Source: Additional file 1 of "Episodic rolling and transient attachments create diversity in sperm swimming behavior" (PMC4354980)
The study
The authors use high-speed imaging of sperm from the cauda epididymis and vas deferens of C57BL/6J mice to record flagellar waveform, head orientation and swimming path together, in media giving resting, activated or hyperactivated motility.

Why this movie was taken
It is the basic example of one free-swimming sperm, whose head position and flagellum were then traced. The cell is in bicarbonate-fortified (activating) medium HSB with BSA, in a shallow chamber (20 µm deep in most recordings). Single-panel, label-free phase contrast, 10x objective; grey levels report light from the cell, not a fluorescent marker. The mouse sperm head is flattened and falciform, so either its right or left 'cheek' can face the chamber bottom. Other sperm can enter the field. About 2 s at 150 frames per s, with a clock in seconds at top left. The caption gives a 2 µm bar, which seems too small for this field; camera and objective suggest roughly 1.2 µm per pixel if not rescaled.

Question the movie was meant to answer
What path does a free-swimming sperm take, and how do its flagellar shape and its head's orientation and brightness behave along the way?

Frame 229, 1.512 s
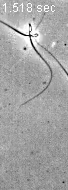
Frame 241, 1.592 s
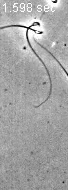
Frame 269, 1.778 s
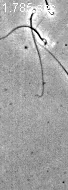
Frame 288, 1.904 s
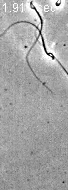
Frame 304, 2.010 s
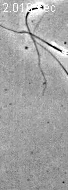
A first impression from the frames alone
The sperm keeps beating but stops turning its head over, apparently aborting a half-turn midway. Until about 1.55 s the hook changes sides once per strong bend. The strong bends near 1.63, 1.82 and 2.02 s then all fall on the same side. Near 1.745 to 1.778 s the head goes bright and loses its outline, as in earlier edge-on phases, then apparently shows the same cheek again. If so, rolling is not an obligatory part of each beat and can fail partway. That the half-turn was abandoned is inference: the clock overlaps the head, and two rapid half-turns would look similar.

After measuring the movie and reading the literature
A sperm keeps beating but stops flipping over
One mouse sperm that had turned its flat head over once per tail beat keeps beating but shows the same side for its last two beats, a lapse that the source paper already plots for this very cell and explains in other cells as an aborted roll.

What cannot be tested here comes first. The movie does not show the direction in which the head turns, so relapse rather than a complete turn is inferred; and with one crossing there is no test of cause.

A mouse sperm head is flat and hooked, so the side of the hook tells which cheek faces the viewer. In this one cell the strong bends alternate right and left in 10 of 10 successive pairs, every 24 frames or 0.16 s on average. Template matching finds ten matching runs of alternating cheek up to frame 223, so the method sees turnovers when they occur.

Then the alternation stops. The next two strong bends, at frames 274.5 and 302, fall on the same side as that at 243.5: 0 of 2 alternate. All 20 of 20 high-confidence frames between 235 and 289 show one cheek, and 37 of 38 at a looser cut. Pasting the clock over earlier heads left 118 of 118 confident scores correct, so the clock does not create the result.

Some measurements are against or silent. Eight of the 69 late frames score zero or opposite, most of them near zero and in poorly resolved heads, one where the neighbour overlaps. Frames 263-270 cannot be scored, and after 289 the evidence is only a lean and a visible downward hook. The last beats are also slower, 31 and 27.5 frames.

The best explanation is an abortive roll: the head brightens and loses its outline at 263-268, then shows the same cheek again. A hidden full turn is less likely, since earlier half-turns were each followed by at least 12 confident frames of the new cheek.

The source paper already contains this. Fig. 1G gives this same cell one unbroken left-cheek bar from about 1.55 s to the end, and Fig. 1C colours its track the same way, although the text does not remark on it. The passage on Fig. 3 describes abortive rolls in another cell and concludes that each beat attempts a roll that may fail. Fig. 4 shows cells that rarely or never roll, and Fig. 2 regular alternation in a hyperactivated cell. The first reader's conclusion is right, and is the authors' own.

The other two movies show one cheek kept over several beats only in attached cells, 2 of 2 by eye; neither repeats the event in a free cell.

What is left is a coincidence in time: turnover stopped as the cell met its neighbour, in 1 of 1 crossing. Contact, the chamber surface and spontaneous variation remain equally untested. The finding is real and ordinary.

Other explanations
(1) Two quick half-turns or a 360-degree roll within frames 259-271. For: frames 263-270 are unresolved and 269-270 score about zero. Against: each earlier half-turn was followed by at least 12 confident frames of the new cheek, and the two next strong bends would both have to hide one; about 0.08. (2) Clock, overlap or misread head. Against: clock-overlay test, 118 of 118 confident trials correct, and the authors' own scoring; about 0.02. (3) Cause, separate from the above: passing contact with the neighbour stops the roll. For: heads cross at about frames 222-234 and lie together at 242-248, just around the last turnover. Against: n = 1, no control crossing, and the paper shows sparse and abortive rolling with no applied stimulus; about 0.2. Surface trapping or spontaneous variation is equally open.

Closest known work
Nearest: PMC4354980 (opened, source). Same cell and same lapse in Fig. 1C and 1G, and the same explanation for other cells in Fig. 3. Left over: it does not discuss this lapse or its timing with the neighbour crossing. PMC6023239 (opened in passages): holography of mouse sperm, alternating CW and CCW rolls, and a non-rolling LCh sperm; the passages read show no cell stopping midway. PMC8387022, PMC10729817 and PMC11809349: only abstract openings seen in search, on bovine rolling, human head rotation and simulated rotation.

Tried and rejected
A halo-based head tracker and saturated or dark pixel counts failed once other cells and the clock overlapped the head; not used. Head brightness was not used as proof of turnover because the paper says it peaks in abortive rolls too. A true flip at frames 253-258, suggested by the left-leaning head, was rejected: those frames score A by 0.08-0.18. The clock as the source of the one-sided score was rejected by the overlay test. Searches for collision-stopped rolling found nothing, which is weak evidence.

